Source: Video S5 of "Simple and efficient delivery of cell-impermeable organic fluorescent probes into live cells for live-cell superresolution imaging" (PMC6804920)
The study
The authors test short peptides as carriers for organic fluorescent dyes that do not cross the membrane of live cells by themselves. Cells are simply incubated with peptide and dye together, and the labelled structures are then imaged, including by structured illumination microscopy (SIM), a superresolution method.

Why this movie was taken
It is part of the two-colour live-cell SIM imaging. Live human U-2 OS cells were incubated for 1 h with the peptide PV-1 (4 µM), Tubulin-Atto 488 (5 µM; a docetaxel-based probe for microtubules) and Morph-Alexa 647 (3 µM; a probe for lysosomes). Microtubules are shown in green and lysosomes in magenta (colours inferred from the probes and the image). Single panel. The printed clock, read as min:s, runs from 00:00 to 03:12 over 25 frames, about 8 s apart if evenly spaced; the printed "5 frames/s" appears to be playback speed. Scale bar probably 2 µm, as in the matching figure panel.

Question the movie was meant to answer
How are lysosomes and microtubules arranged relative to each other in a live cell, and what, if anything, changes in either over about 3 min?

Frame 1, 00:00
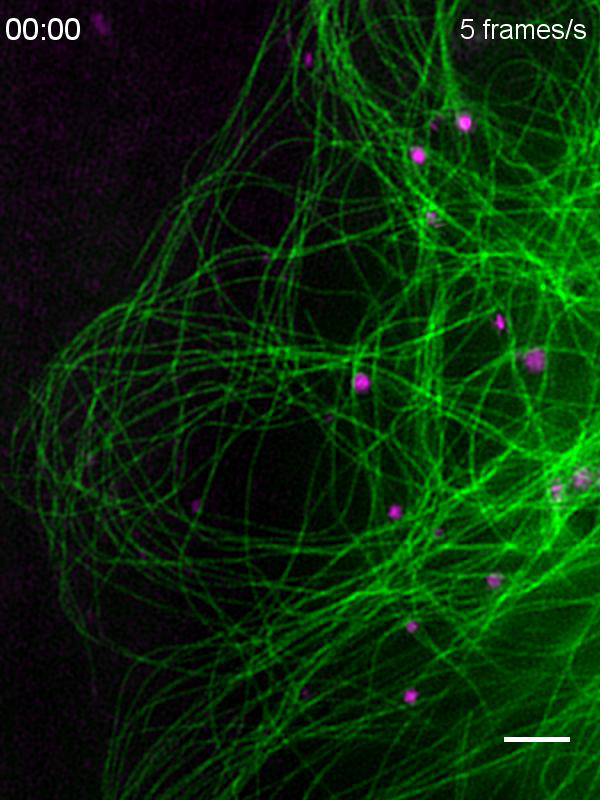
This is the edge of a living U-2 OS cell, where lysosomes sit within the microtubule network that normally serves as their transport track. In mammalian cells, kinesins generally carry lysosomes outward and dynein carries them back toward the nucleus. They also pause, tether or jiggle in place, so a lysosome beside a filament need not be travelling on it. Morph-Alexa 647 probably accumulates in lysosomes because its morpholine group is protonated in their acidic lumen. Tubulin-Atto 488 binds the microtubule lattice through docetaxel, a drug that suppresses microtubule growth and shrinkage, so this network may be less dynamic than an untreated one.

At the start the network is intact: single filaments resolve in the thin periphery, bend back along the cell margin and form loops in the protruding lobe, while toward the thicker interior they converge into dense bundles. The lysosomes are sparse, separate, mostly round bodies, roughly half a micrometre wide if the bar is 2 µm. Most lie in the inner part of the view, with few, fainter ones in the lobe. Many touch or overlap filaments, though in so dense a mesh some contacts must be chance overlap. The following frames can test which lysosomes move, whether they follow filaments, and whether the filaments themselves shift.

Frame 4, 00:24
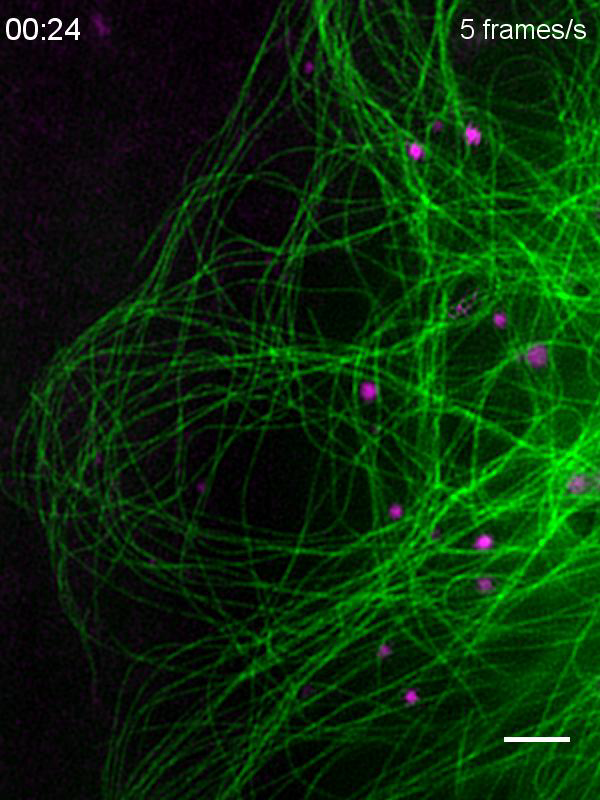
Lysosome transport is intermittent: a few lysosomes run while most stay put. One, probably from the pair in the densest bundle, travels about 2.7 µm toward the periphery, mostly in the first 16 s, then nearly stops. Another moves about 1 µm along the lower bundle, also slowing by the end. Both follow the local filaments, so motor-driven runs ending in a pause or tether fit well, with kinesin likely for the outward one. The faint lobe lysosome moves about 0.6 µm beside a single steep filament bordering the open centre, and it too has nearly stopped by 00:24. Another, in the upper crossing region, goes inward, partly back, then inward again, perhaps through competing motors or switching between filaments. Its broken, striped look reflects motion during SIM acquisition, not fragmentation.

Most other lysosomes shift by 0.5 µm or less, including ones touching filaments, so contact alone does not mean transport. The microtubule framework persists, while individual filaments bend and slide sideways, especially around the lobe's open centre. Docetaxel would not prevent such movement. I see no clear growth or shrinkage; one apparent free filament end above the lobe stays where it was.

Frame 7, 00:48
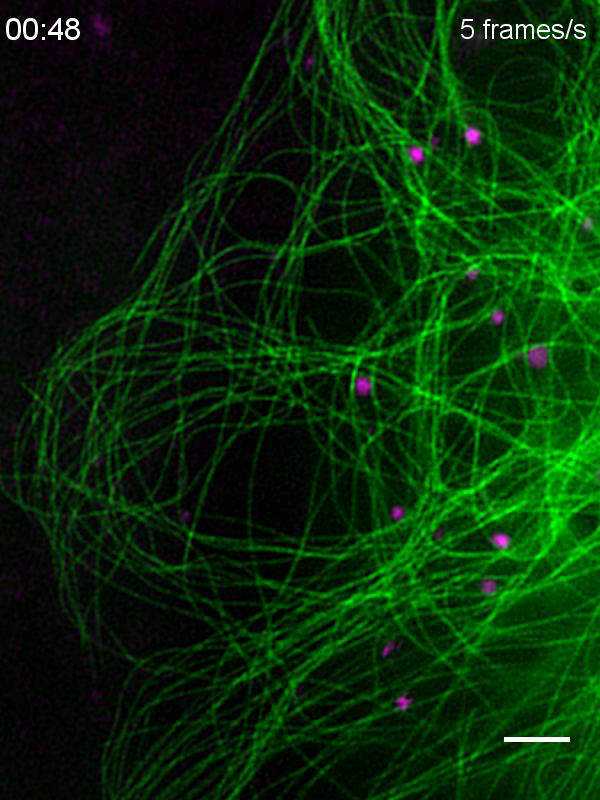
Several lysosomes now reverse along their paths, so transport here includes back-and-forth movement as well as runs and pauses. The clearest moves about 1 µm inward beside the lower bundle by 00:40, then returns roughly 0.85 µm in the next 8 s, smeared by its motion. Reversal along nearly the same line fits opposing dynein and kinesin activity on one filament or bundle, though a switch between antiparallel filaments would look the same. The upper-crossing lysosome keeps alternating, with about 1 µm net displacement.

The faint lobe lysosome goes back down beside its steep filament, about 1.3 µm, to where that filament meets others by 00:40. At 00:48 it sits about 0.4 µm away, beside a neighbouring filament on the other side of the junction. It has probably changed tracks at the crossing rather than simply turned back.

The bright lysosome that probably made the earlier outward run creeps 0.5 µm inward, so its stop was a pause. A body in the dense bundle shifts inward and is gone by 00:48, leaving either the view or the focal plane, while another comes into view near the bright filament convergence. Most others only jiggle. Filaments keep bending and shifting, but their overall layout persists.

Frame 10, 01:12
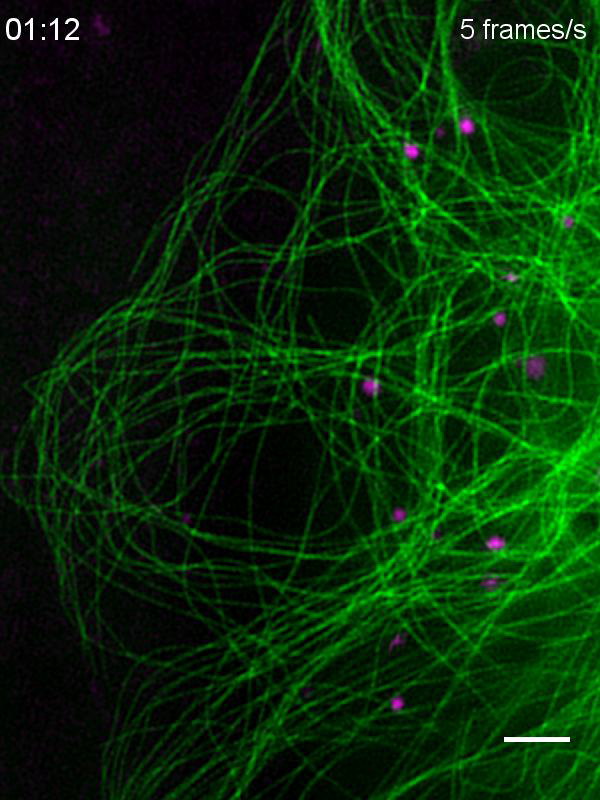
Opposing transport continues in the upper crossing region, where one lysosome makes the largest reversal so far. It travels about 2 µm outward along the arching filaments by 00:56, is back by 01:04 and ends about 0.6 µm further inward by 01:12, assuming the similar faint bodies are one organelle. At 0.25 µm/s or more, this is probably motor-driven, with kinesin the likely outward motor and dynein the inward one, though filament polarity is unknown.

The bright lysosome above it makes a similar excursion of about 1.1 µm, returning within 8 s. It is round, striped while displaced, then round again, which supports motion during SIM acquisition rather than fragmentation. A third, by the bright filament convergence, creeps about 0.6 µm outward, perhaps partly carried by filament movement.

Small shifts can matter too. A bright lysosome lying between two steep filaments beside the lobe's open centre overlaps one of them at 01:04 and, after moving about 0.3 µm, the other at 01:12. It may have passed from one track to the next, or simply been jostled between them. The lobe lysosome has paused, and most others also shift by less than 0.4 µm. The filaments around the crossing keep bending and spreading, yet the wider network holds.

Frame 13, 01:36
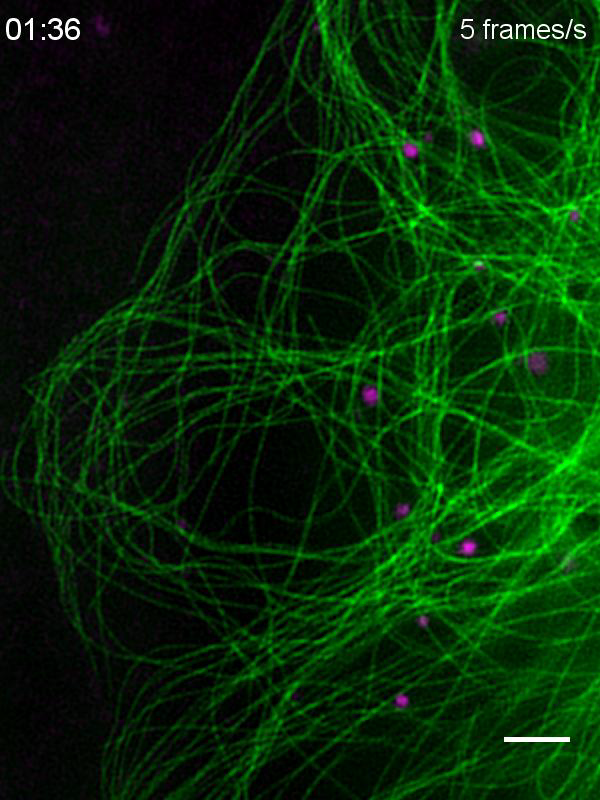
Dense bundles carry lysosomes in both directions at once. In the lower bundle, the bright lysosome creeps about 0.8 µm outward at a nearly constant 0.03-0.04 µm/s, while its faint neighbour moves about 2.5 µm inward, speeding up from roughly 0.05 to 0.15 µm/s and growing dimmer. Opposite directions and different speeds argue against the bundle sliding as one unit. Separate motor-driven movements fit better, probably dynein for the inward run; the slow creep could be motors working against tethers or crowding, or drift of one filament. The inward runner may be dimming as it leaves focus or smears with motion.

Just below this bundle, another lysosome moves about 1 µm inward by 01:28, then pauses. The upper-crossing lysosome reverses again, moving about 0.9 µm outward in the first 8 s and then staying on the arching filaments. Most others, including the lobe lysosome, shift by less than 0.5 µm. Filaments beside the lobe's open centre bend into wavier curves, but the network keeps its layout.

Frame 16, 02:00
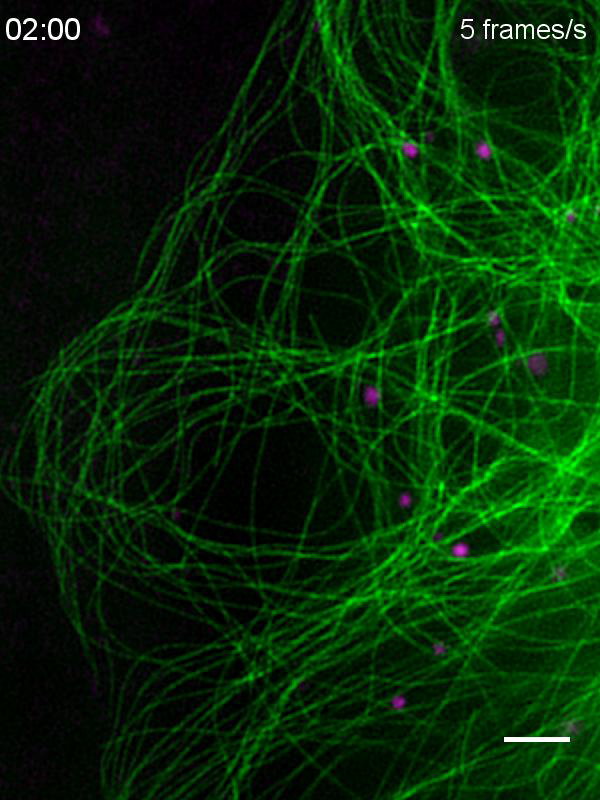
Two lysosomes come together and stay distinct, so meeting does not lead to visible fusion here. The upper-crossing lysosome probably leaves its arching filaments and travels about 1.5 µm within 8 s to reach another. Its speed of roughly 0.2 µm/s suggests motor transport. The pair stays nearly touching until 01:52, then separates to about 0.6 µm by 02:00. In other cells, lysosomes can exchange content during brief contacts, but this could equally be a chance encounter on crossing tracks, and which body is which afterwards is uncertain.

Elsewhere, earlier runs end. The bright lysosome in the lower bundle slows from its creep to a stop after about 0.25 µm, while the inward runner pauses, then backs up about 0.4 µm. After a pause, the lysosome below the bundle first moves about 0.8 µm away from it, then a similar distance inward, perhaps by switching tracks. Further below, near the inner edge of the view, a lysosome about as bright as the meeting pair appears at 01:52 and dims by 02:00, probably while passing through the focal plane. Some bundle filaments bow near their convergence, but the network persists.

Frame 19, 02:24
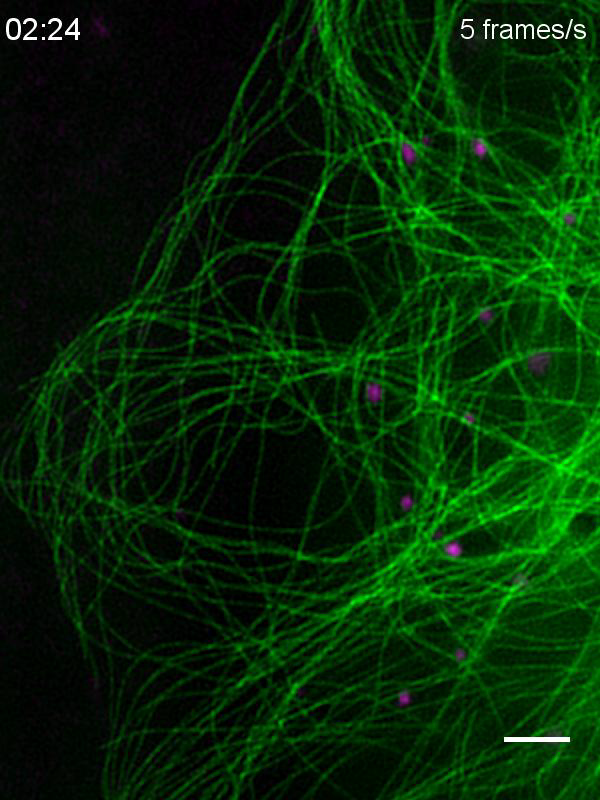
The two lysosomes that met now part, so their contact was transient and both remained separate bodies. The inner one leaves at 02:08, running about 1.9 µm in 8 s (roughly 0.24 µm/s, a motor-like speed), then turns sharply and advances about 0.65 µm per frame toward the periphery, reaching an oblique bundle by 02:24. A turn that sharp suggests a switch between crossing filaments rather than one curved track. Its former partner shifts by only 0.3 µm, so the pair ends about 3 µm apart.

The faint inward runner near the lower bundle, almost still until 02:16, goes back outward about 1.2 µm in the last 8 s, probably as kinesin prevails over dynein. Another lysosome, on the lobe side of that bundle, hops about 0.4 µm toward it and mostly returns, as if tethered, while the one below the bundle moves inward by about 0.6 µm. Most others barely move.

Above the lobe, a stretch of neighbouring, nearly parallel filaments draws closer together and looks brighter as a group. Sideways bending could press them together, or crosslinking proteins could be holding them, but neither cause is visible here. The rest of the network flexes without changing its layout.

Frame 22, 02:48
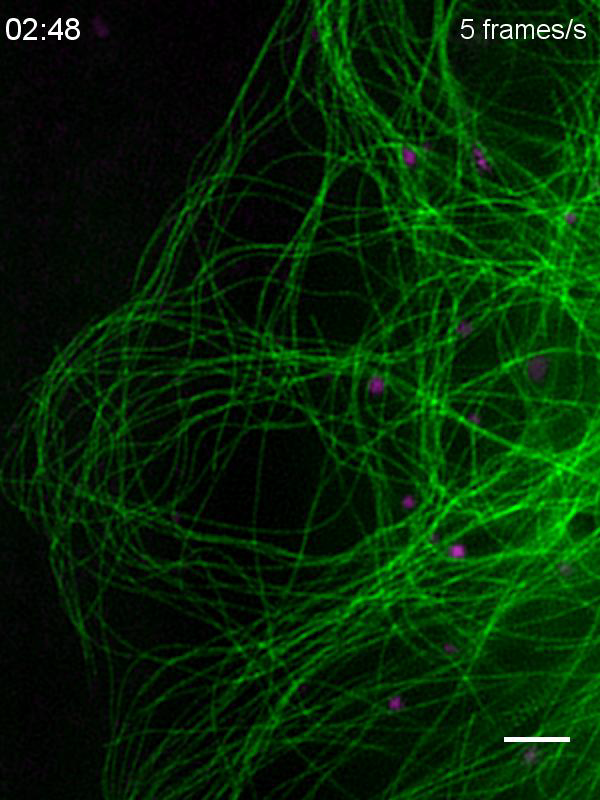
Runs keep stopping and restarting, and the faint runner near the lower bundle reverses once more. It undoes its outward trip, moving about 1 µm inward by 02:32 and about 0.5 µm more by 02:40, then nearly stopping. The slowdown from roughly 0.13 to 0.07 µm/s, after repeated reversals, fits a lysosome carrying both motors, with dynein probably prevailing now.

The two former partners exchange roles. The one that ran off stays at its oblique bundle, shifting by less than 0.3 µm per frame. The other, which had stayed where they met, holds still until 02:40 and then moves about 0.6 µm toward the periphery in 8 s, following the filaments it was resting beside. Its long rest there was thus a pause.

Below the lower bundle, the lysosome that came into view at 01:52 moves about 1 µm outward, and two others wander or creep by less than 0.5 µm. The bright lysosome in the upper region hops about 0.5 µm inward, then partly back, striped by motion at 02:48. Most others only jiggle. Above the lobe, the converging filaments close into what looks like a single bright strand by 02:40, too close to resolve, and begin to loosen at 02:48. The wider network keeps its layout.

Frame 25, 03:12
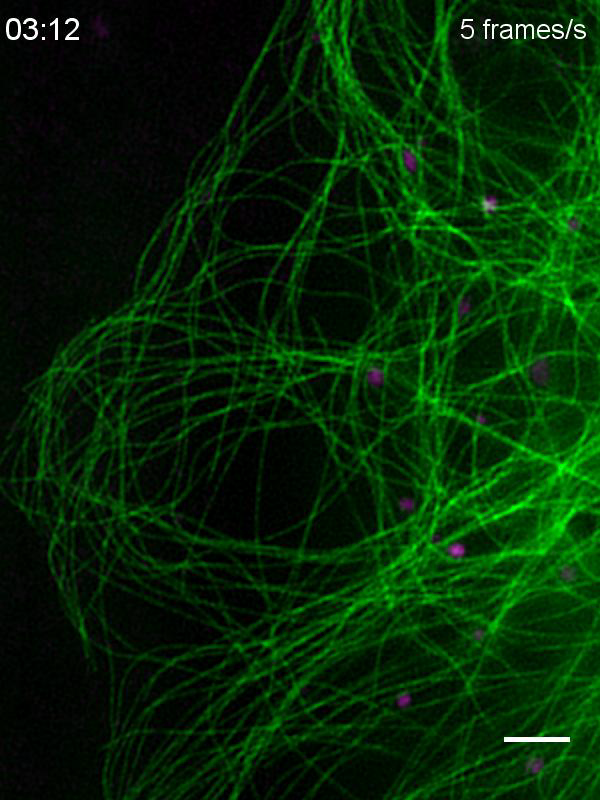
Lysosomes continue to make short runs that end in pauses up to the last frame. The bright lysosome in the upper region travels about 1.4 µm into the crossing filaments, at 0.06-0.08 µm/s for 16 s and then at about 0.025 µm/s. By 03:12 Tubulin-Atto 488 signal overlaps it, most likely because filaments meet at this point. A lysosome below the lower bundle moves about 0.9 µm inward by 03:04, then almost stops, while its neighbour hops back and forth by about 0.4 µm, as if tethered.

The two former partners still differ: the one on the oblique bundle stays paused, while the other, which had just moved outward, shifts a further 0.65 µm in uneven steps beside steep filaments. The lobe lysosome fades, by leaving focus or bleaching.

The filaments that had closed up above the lobe separate again, so their contact was reversible. An apparent free filament end nearby stays within about 0.3 µm for all 192 s, slow image drift included. In untreated HT-1080 cells, microtubule ends grow at some 14-20 µm/min [PMC8606533], so this end is paused, as docetaxel binding would favour. The network's layout outlasts these 3 min. Lysosomes thus change position and probably tracks within a persistent, flexible scaffold, and most remain local at any moment.

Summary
Microtubules serve as a lasting, flexible track network in this U-2 OS cell edge. Lysosomes use it intermittently, in short runs broken by pauses and reversals. By 00:24 one lysosome had probably run about 2.7 µm outward along a dense bundle, while a faint one in the lobe followed a single steep filament; by 00:48 the latter had gone back and probably crossed to a neighbouring filament. Reversals came in the lower bundle by 00:48 and in the upper crossing region by 01:12, the fastest at 0.25 µm/s or more. Between 01:12 and 01:36 two lysosomes moved in opposite directions near the same bundle, so the bundle did not simply carry both. Two others met by 01:44 and had parted by 02:08 without visible fusion; one then turned sharply, probably switching tracks, and the other moved off only after 02:40. Runs and pauses continued to 03:12. Kinesin and dynein are the likely motors, but neither was labelled and filament polarity is unknown. Most lysosomes stayed local at any moment. Filaments bent and slid sideways, and one set closed into a tight bundle by 02:40 and reopened by 03:12, while the looped periphery and converging bundles persisted.

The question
The movie answers this partly. Its first frame shows separate lysosomes scattered through the microtubule mesh, mostly toward the interior, many touching filaments. The frames to 00:48 show runs following local filaments and a probable track change in the lobe, those to 01:36 reversals and opposing movement, and those from 01:44 to 02:24 an encounter, a separation and another probable track switch. Comparing 00:00 with 03:12 shows that the network's layout persists while filaments flex and regroup. Attachment remains unproven, because in one optical plane overlap is not binding, and 8 s intervals make some identities uncertain and average over pauses; sampled every 0.3 s in other cells, lysosome runs have median speeds near 0.6 µm/s [PMC3908945]. One apparent free filament end neither grew nor shrank by more than about 0.3 µm. Docetaxel probably contributes to this, so the network's persistence may not represent untreated cells.

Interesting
1. Some lysosomes overlap Tubulin-Atto 488 signal, most clearly the bright upper one at 03:12, but filaments meet there. The faint runner is no brighter in this signal than its dense surroundings at any time, and bright lysosomes away from filaments are dark in it, which argues against strong bleed-through. Another taxane probe does collect in acidic vesicles [PMC8609524]. Confidence in uptake here is low. Test: omit each dye in turn, and take z-stacks.

2. The largest lysosome, in the inner region, shifts only about 0.35 µm, up to half of it drift shared with the network, while smaller ones run. Size alone may not explain this: swelling lysosomes twofold slowed diffusion but not active transport [PMC3908945]. Tethering is an alternative, since SNX19 links endolysosomes to the ER and lowers their motility [PMC8316374]. Confidence is low, from one organelle. Test: track many lysosomes by size and label ER contacts.

3. Lysosomes dim over the movie. A spot outside the network also loses more than half its signal, and the diffuse background fades too, so bleaching probably contributes, though loss of acidity or of focus could as well. The spot moves only about 0.1 µm, which argues against large stage drift. Confidence is moderate. Test: vary the illumination and add a ratiometric pH sensor.

